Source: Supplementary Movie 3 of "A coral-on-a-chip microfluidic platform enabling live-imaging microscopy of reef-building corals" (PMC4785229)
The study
The authors detach single polyps from reef-building corals, let them settle on glass as small clonal pieces (micropropagates) in a microfluidic channel, and film live coral processes, including calcification, bacterial infection and the response of the coral and its symbiotic algae to light stress.

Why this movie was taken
It is the whole-micropropagate view of the light-stress experiment. One settled Pocillopora damicornis micropropagate made of three polyps is kept at 24 °C under constant flow of filtered artificial seawater, with light at 2,500 µmol photons per m² per s (the aquarium light was 200). Single panel, 4X objective. Grey: bright field. Green: the coral's own GFP, which the paper says marks individual polyps, concentrated around the mouth and tentacles. Red: autofluorescence of chlorophyll in the symbiotic algae (zooxanthellae). No dye is added. One frame every 10 min for 8 h; elapsed time is printed top left. Scale bar 500 µm.

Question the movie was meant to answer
What happens to the symbiotic algae and the coral tissue during hours of strong light, when, and where in the micropropagate?

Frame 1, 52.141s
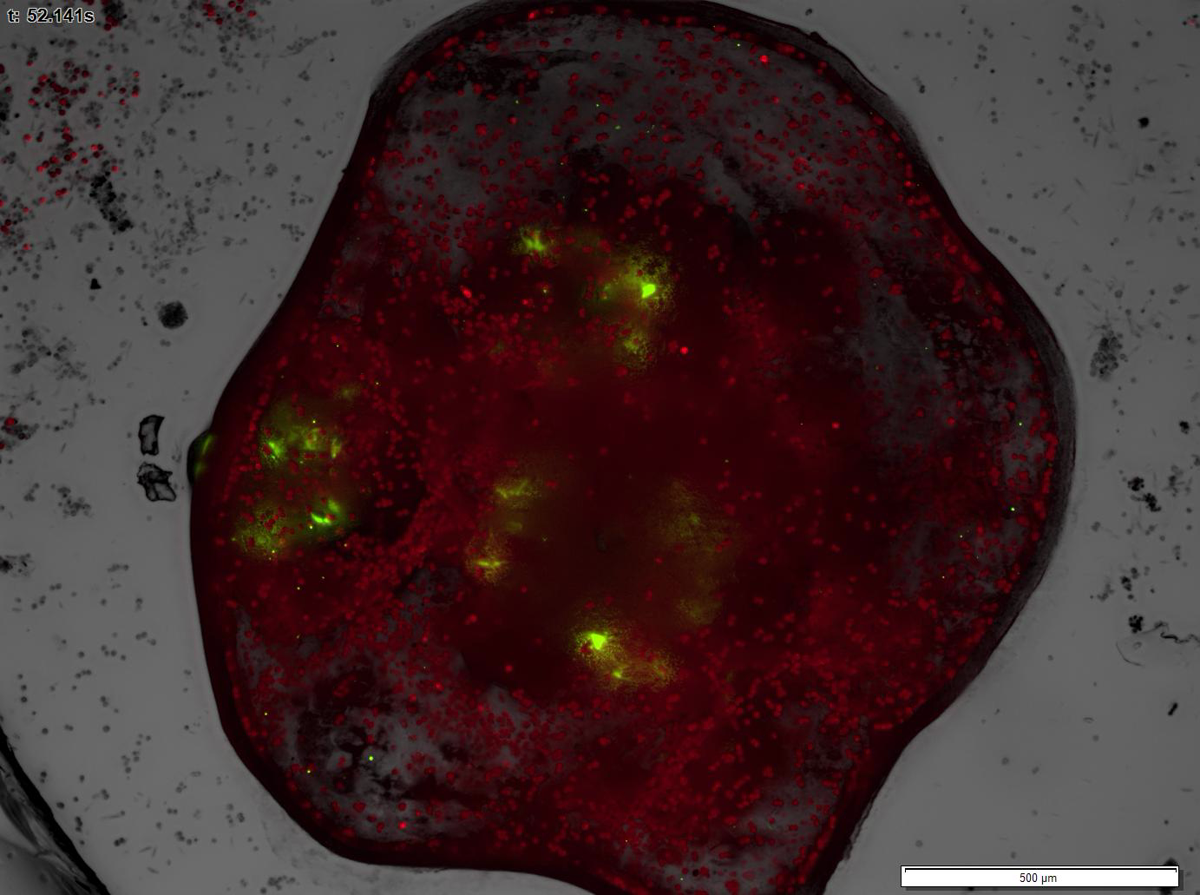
This is a small animal–alga partnership: three clonal Pocillopora polyps joined by a shared sheet of tissue, the coenosarc, spread over skeleton and glass. In corals generally, the algae live inside gastrodermal cells lining the gut cavity, each enclosed in a host membrane, and trade photosynthetic sugars for the host's inorganic carbon and nitrogen. Strong light can drive their photosystems beyond what carbon fixation and repair can absorb. The resulting reactive oxygen is thought to damage both partners and promote bleaching, by algal expulsion, pigment loss or host-cell detachment. The experiment asks which of these follows a roughly twelvefold rise in light without added heat.

At under a minute, the colony is still intact and well stocked. Its margin is smooth and continuous, and chlorophyll marks algae throughout the coenosarc, resolved singly in the thin outer tissue but blurred over the thick centre, probably by tissue depth and skeleton. Host GFP clusters in patches around the polyps' mouths and tentacles, including a polyp close to one edge. Algae-sized cells already lie on the glass outside, some still fluorescing with chlorophyll; these were probably shed during settlement or handling, so they set the baseline against which later expulsion must be judged.

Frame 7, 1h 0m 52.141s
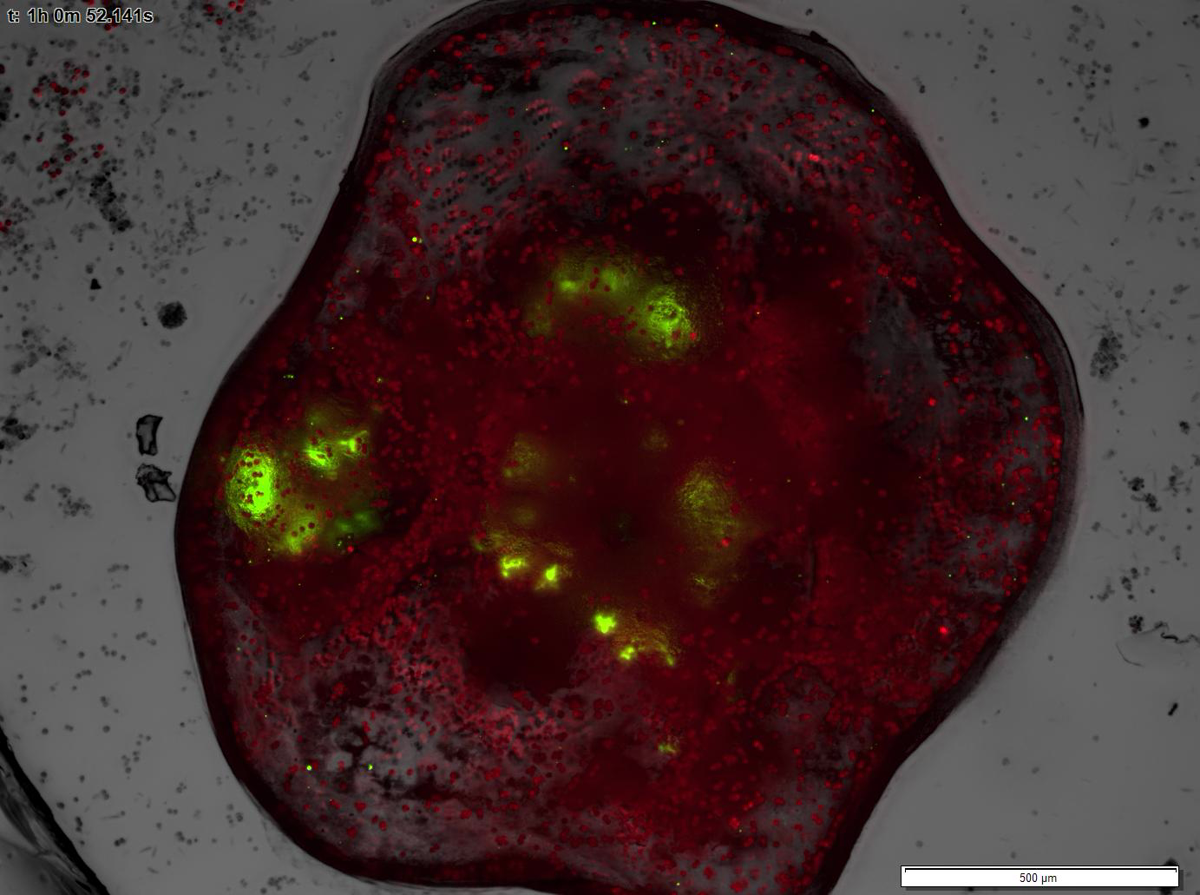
During the first hour the polyps move and the algae's fluorescence dips and recovers, while the partnership stays intact. Chlorophyll fluorescence falls by nearly a fifth across the colony by 20-30 min and is back at its starting level by 1 h. A dip that reverses this fast is probably heat-dissipating quenching in the algal photosystems, although focus and tissue movement may add to it. Algae on the glass dim over the same half hour, then only some recover; their bodies remain, so the others have probably bleached or stayed quenched without a host around them.

GFP-rich tissue repeatedly changes shape: the upper polyp's signal almost vanishes around 30 min and is back by 40 min, too fast for GFP loss and synthesis, so tentacles and oral tissue are more likely contracting, extending and leaving focus. The small GFP-bearing protrusion beyond the margin, probably a tentacle, withdraws within 10 min, while the polyp beside it gathers a bright GFP patch from 40 min. By 1 h the margin there has swollen outward by roughly 25 µm. Without a dim-light control, this could be ordinary behaviour or a response to light. Algae still fill the coenosarc, and no fresh wave of cells appears outside.

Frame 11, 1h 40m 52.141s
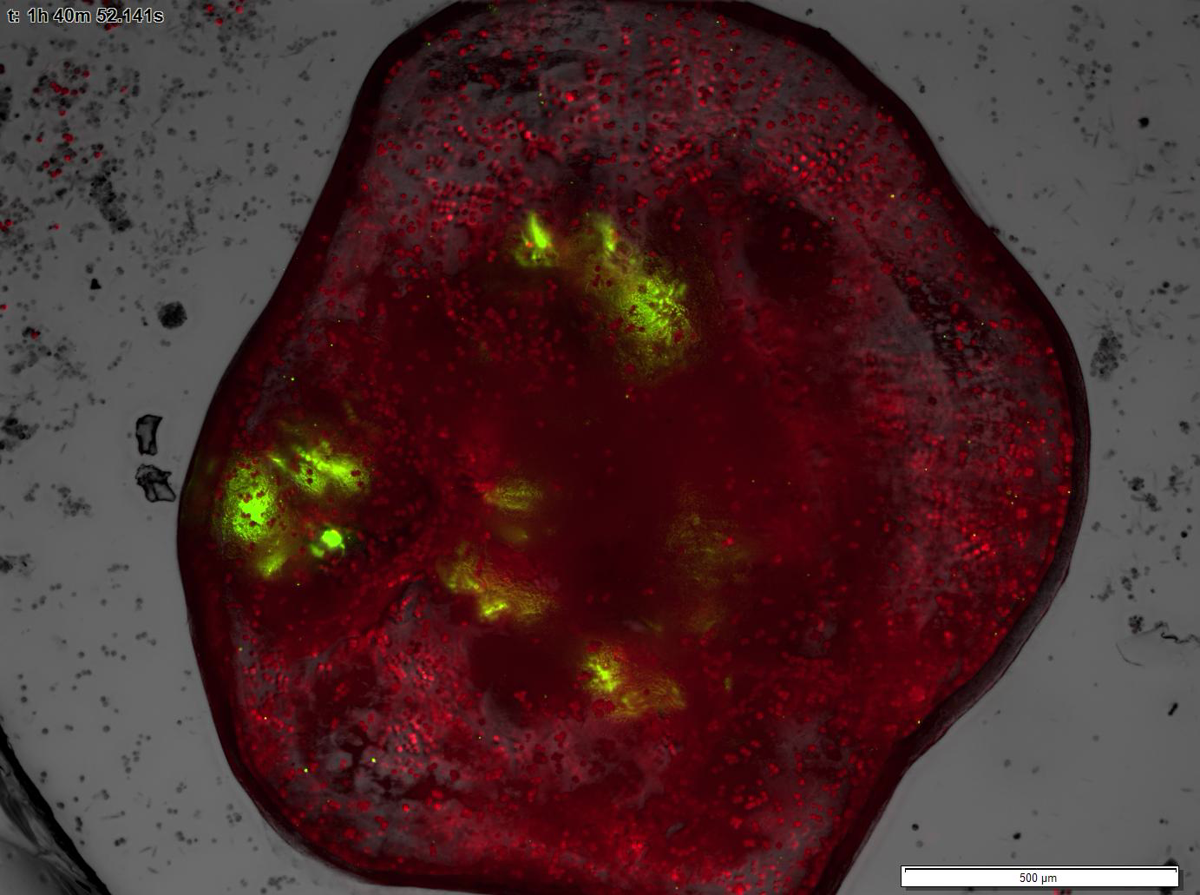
The partnership is still holding at 1 h 40 min, but algal chlorophyll fluorescence is now climbing across the whole colony, by more than a third since 1 h. The rise is gradual in the lower coenosarc and thick centre as well as at the edge. It is too fast for algal growth, and a signal averaged over whole regions should depend little on focus, so the algae are probably re-emitting more of the light they absorb as their photochemistry saturates or its protective quenching weakens. In the upper and right-hand coenosarc the algae also sharpen and brighten in the last 10 min, just as the margin beside the edge polyp swells outward by roughly 20 µm; a change in cavity volume probably brings that tissue into focus.

In the edge polyp, the outermost GFP-rich patch fades to almost nothing by 1 h 30 min, then returns within 10 min, again pointing to tissue contracting and leaving focus rather than GFP destruction. The upper polyp's GFP-rich tissue lengthens and gains finger-like projections in the last 20 min, as if tentacles are extending, while GFP on one flank of the central polyp dims. There is no clear expulsion, and the remaining fluorescent algae on the glass have changed little.

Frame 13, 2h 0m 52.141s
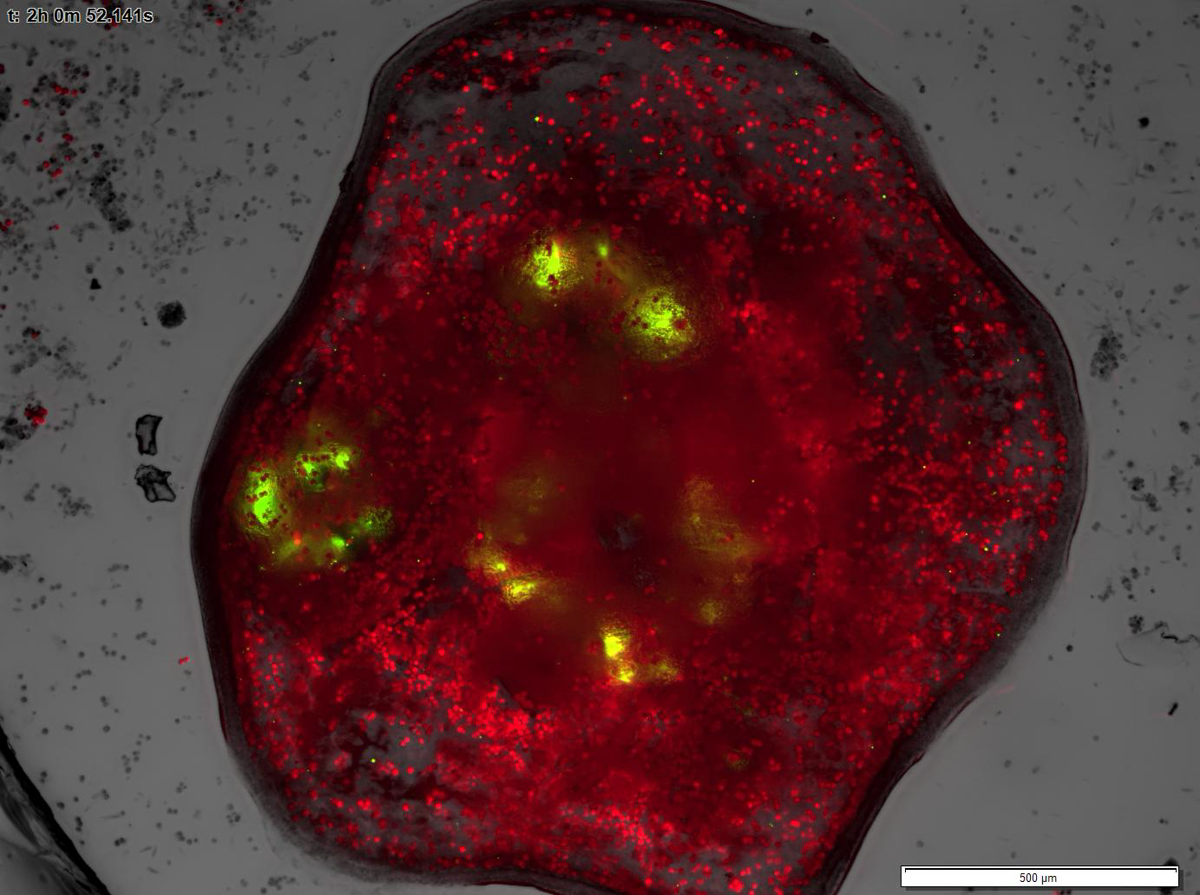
The algae keep brightening throughout the coenosarc, by about another fifth in 20 min, while the host lets its swollen margin fall back. Chlorophyll fluorescence rises about equally in each 10-min step. It rises while the margin is still swollen and again as it draws in, so tissue packing alone does not explain it; strong light is probably also changing how the algae dissipate energy. In the lower coenosarc the algae are especially bright and look more crowded, where contraction may add to the effect. Algae already on the glass do not brighten similarly, which argues against a simple exposure change.

The margin beside the edge polyp moves inward by roughly 25-35 µm in the last 10 min, returning to where it began the movie, and the dark rim becomes paler and more layered, as if the peripheral tissue is deflating. The upper polyp's finger-like projections shorten into two rounded GFP patches, consistent with tentacle retraction, while the edge polyp's GFP fades and partly returns. A fluorescent clump newly appears on the glass, and small fluorescent streaks lie just outside the margin: the first candidates for algal release, although no exit is seen and flow could have delivered them.

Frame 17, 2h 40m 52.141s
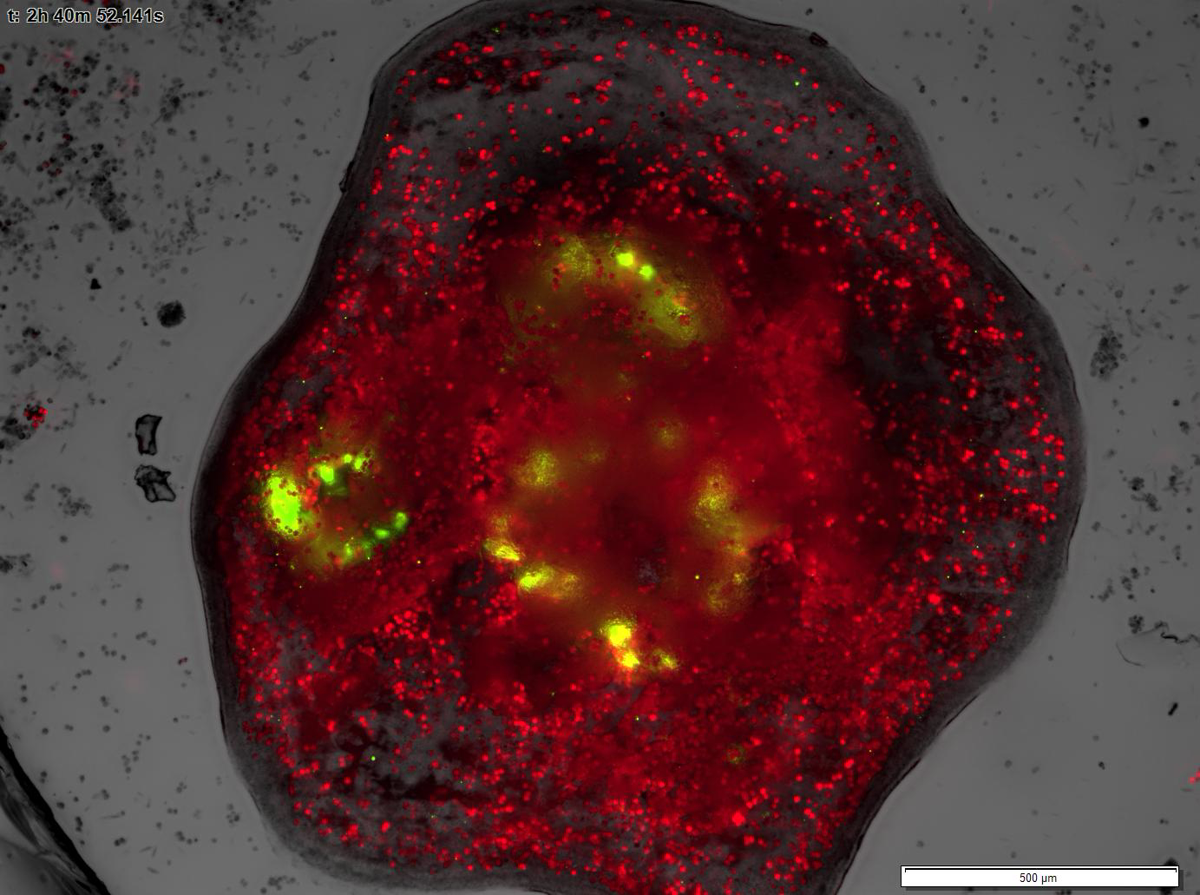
The algal signal has passed its peak, and the outer coenosarc is the first region to lose it. Chlorophyll fluorescence tops out at 2 h 10 min, about twice its starting level, holds for 20 min, then drops. In the upper and right-hand coenosarc it has lost roughly two fifths of its peak by 2 h 40 min, while the edge polyp stays near its maximum and the central polyp is still gaining. Coenosarc of Pocillopora is about half as thick as polyp tissue (PMC5258690), so algae there probably have less self-shading.

After 2 h 30 min the rim turns broad and pale, the diffuse signal of the outer tissue disappears and sparser bright algae stand out. Emptying of the gut cavity or local contraction could redistribute or refocus algae this quickly. Some may also have lost chlorophyll fluorescence or left: a few fluorescent streaks cross the open water at 2 h 10 min and 2 h 30 min, probably drifting pigmented particles, but no accumulation outside yet matches the loss.

The outline barely moves. The edge polyp's outer GFP patch fades at 2 h 10 min, then brightens, while GFP around the central mouth forms a fuller ring. Most fluorescent algae on the upper-left glass have dimmed, probably bleached or quenched, since dark bodies remain there.

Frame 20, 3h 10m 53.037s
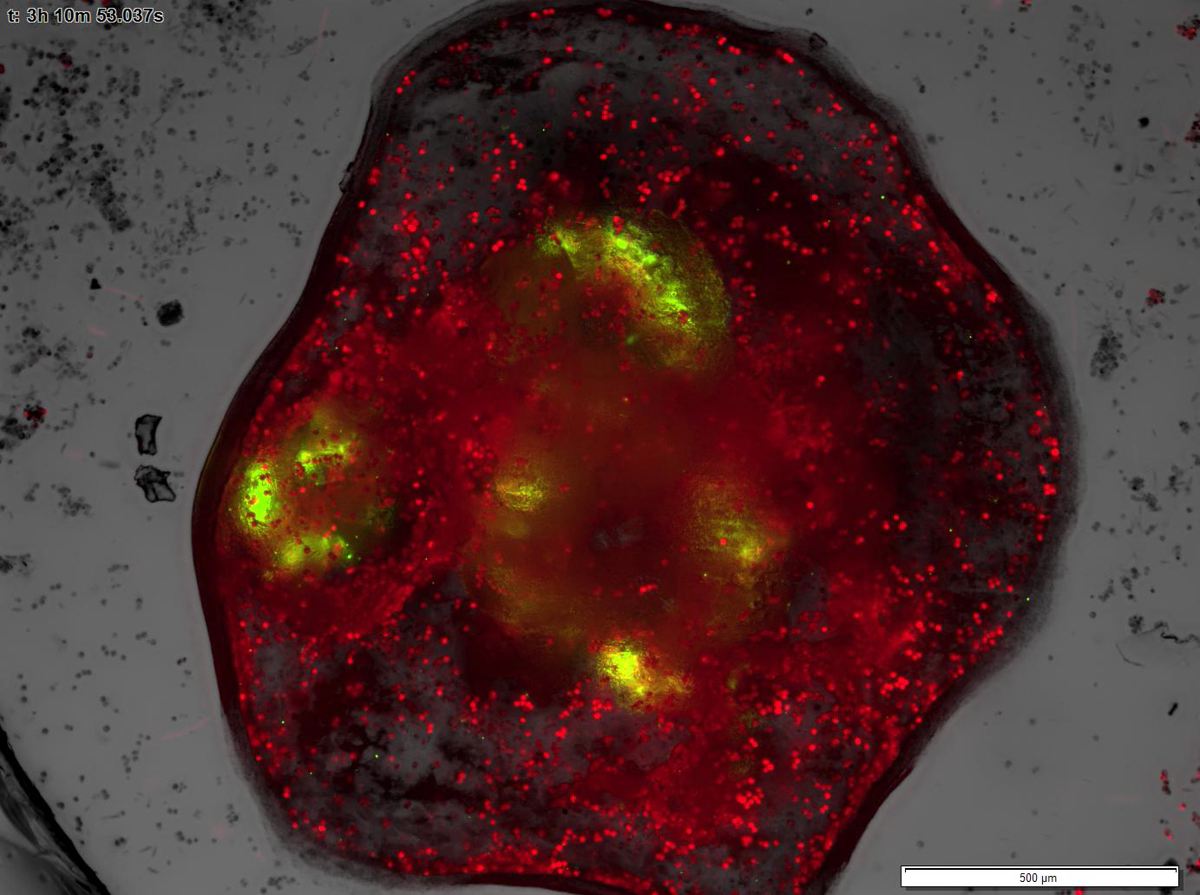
The colony is probably beginning to release algae: the coenosarc loses chlorophyll fluorescence just as fluorescent clumps appear outside it. From 2 h 50 min these collect on the glass across the colony from the edge polyp, blurred fluorescent bodies hang above focus there, and short streaks in the open channel look like particles carried by flow. Meanwhile the right-hand coenosarc loses about a third of its signal and the lower coenosarc about a fifth, leaving scattered cells and small clusters; the upper coenosarc changes little, and the edge polyp stays fully stocked. Expulsion is now more likely than at 2 h 40 min, although redistribution and dimming could contribute, and no exit is caught.

A small pale opening, possibly the mouth, becomes clearer in the central polyp by 3 h. In corals generally, expelled algae leave through the gut cavity and mouth. The polyps still move: the upper polyp's GFP spreads into a broad crescent, while two patches on the central polyp's flank fade within the last 10 min, probably by contraction. The rim beside the edge polyp darkens again and gains a chlorophyll glow, so its earlier paling was reversible, and the margin does not retreat.

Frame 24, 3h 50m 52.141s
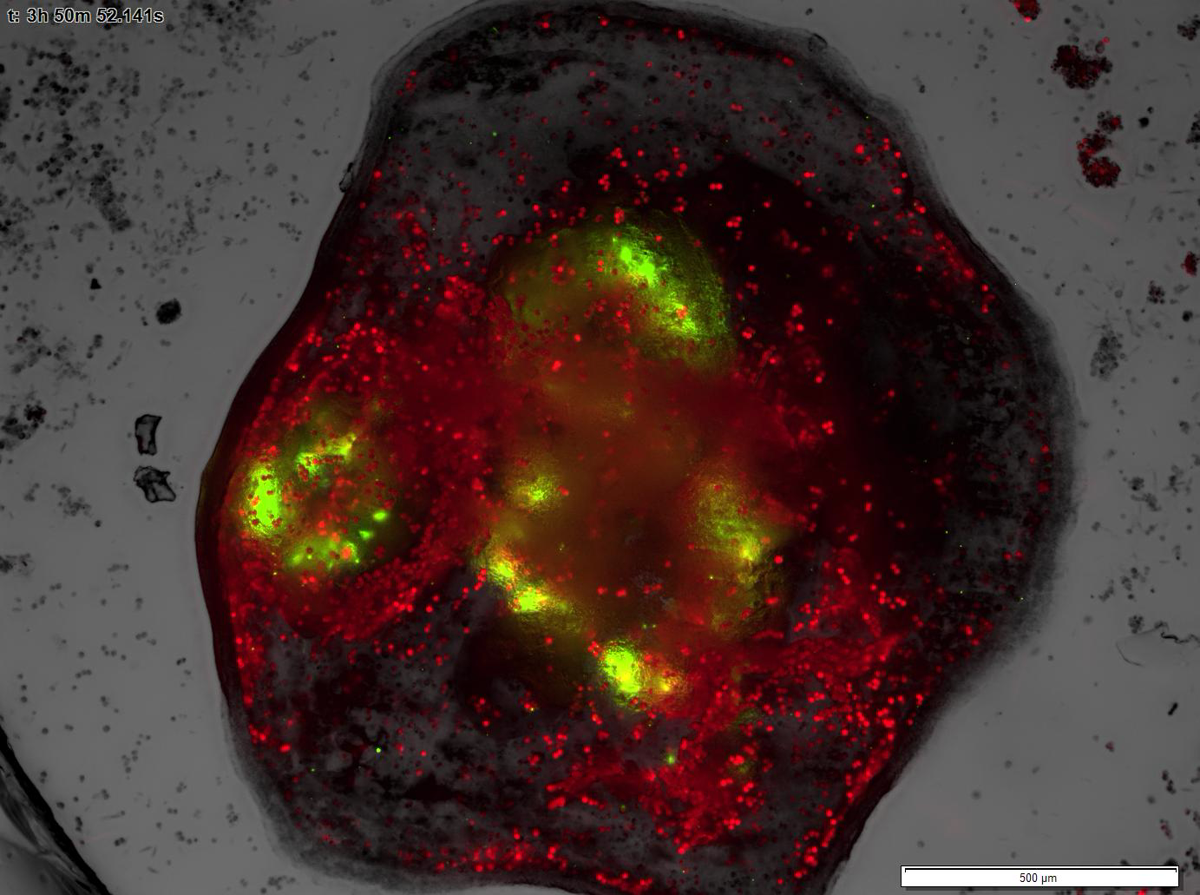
The colony is now very probably expelling algae: algal aggregates build up outside as chlorophyll fades from the coenosarc. One clump appears on the glass off the upper right by 3 h 20 min and a second by 3 h 30 min, when soft fluorescent blobs beside them are probably pellets drifting above focus. More arrives by 3 h 50 min, and the glass covered by algal bodies there grows about fourfold. The larger clumps, about 100 µm across, appear to hold dozens of algae, many still fluorescent, so these cells left with pigment intact. Mucus may bind them; their exit is still unseen.

Loss is uneven. The upper and right-hand coenosarc each lose more than half of their remaining signal, and the lower-left rim loses its chlorophyll glow mainly after 3 h 30 min, while the edge polyp keeps nearly all of its algae. The outline hardly moves, so the host is losing algal signal without wholesale tissue detachment.

Host GFP fluorescence rises by about half over the same 40 min, including in previously hazy central tissue. Fewer algae absorbing the light may unmask it; new protein could also contribute. The GFP patches returning on the central polyp's flank from 3 h 40 min also show movement or refocusing.

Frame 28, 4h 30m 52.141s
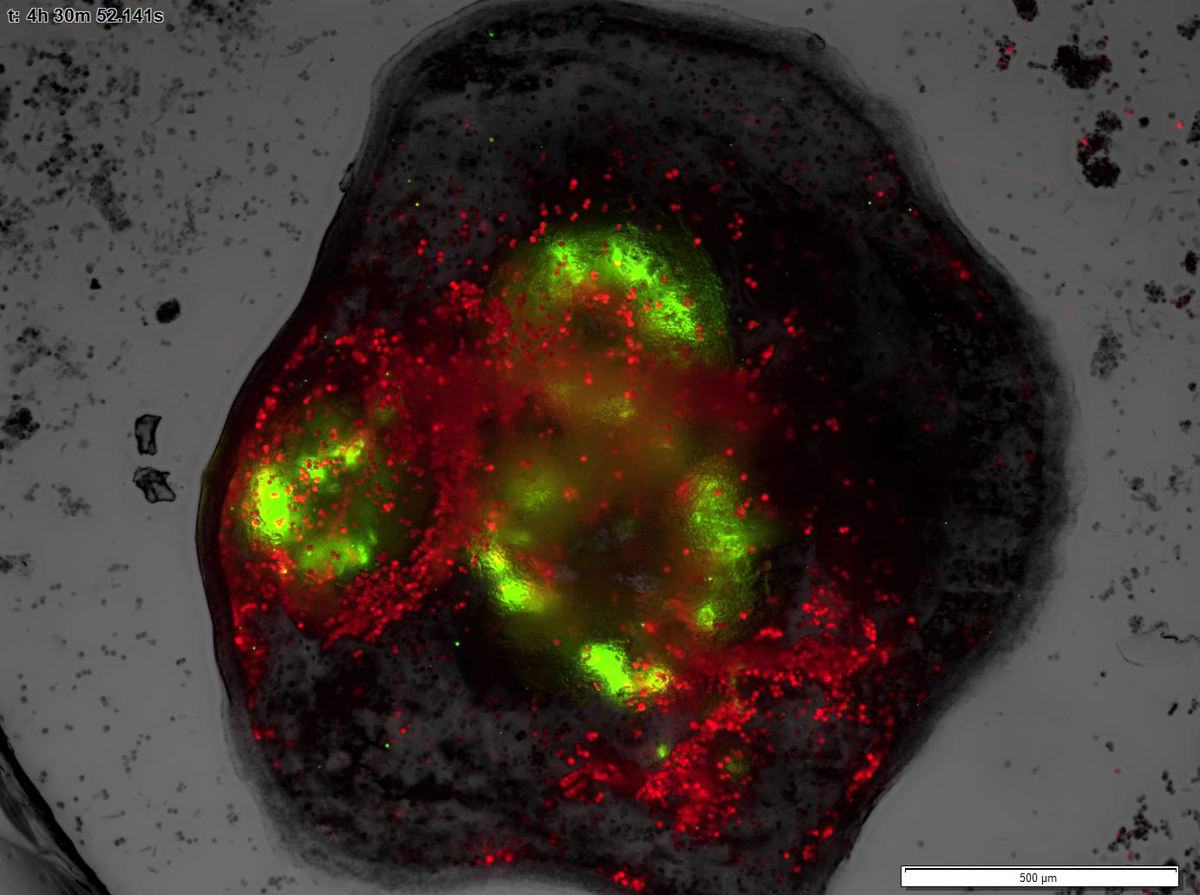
The coenosarc keeps losing fluorescent algae, and those that remain are increasingly confined to tissue around the polyps. The upper coenosarc, right-hand side and lower-left rim thin out gradually to a few bright cells, and the central polyp has lost about a third of its chlorophyll signal in 40 min. Algae persist around the edge polyp, along the bridge to the upper polyp and in the lower-right patch, where they look more tightly packed, perhaps because that tissue is contracting. Dark, algae-sized bodies remain in the upper coenosarc, so some of the loss may be chlorophyll dimming in place rather than expulsion.

Release probably continues: a new fluorescent clump settles off the lower right by 4 h, and blurred pellets drift past at 4 h and 4 h 20 min. The clumps at upper right stay in place but lose most of their fluorescence by 4 h 30 min, so algae can leave pigmented and then bleach or quench outside, perhaps without host shading.

The host remains intact and its GFP fluorescence climbs by another third, in all three polyps. The upper polyp's crescent widens from 4 h 10 min; tentacle movement may reshape it, but a rise this steady and widespread fits loss of overlying algal pigment, or added GFP, better than posture alone.

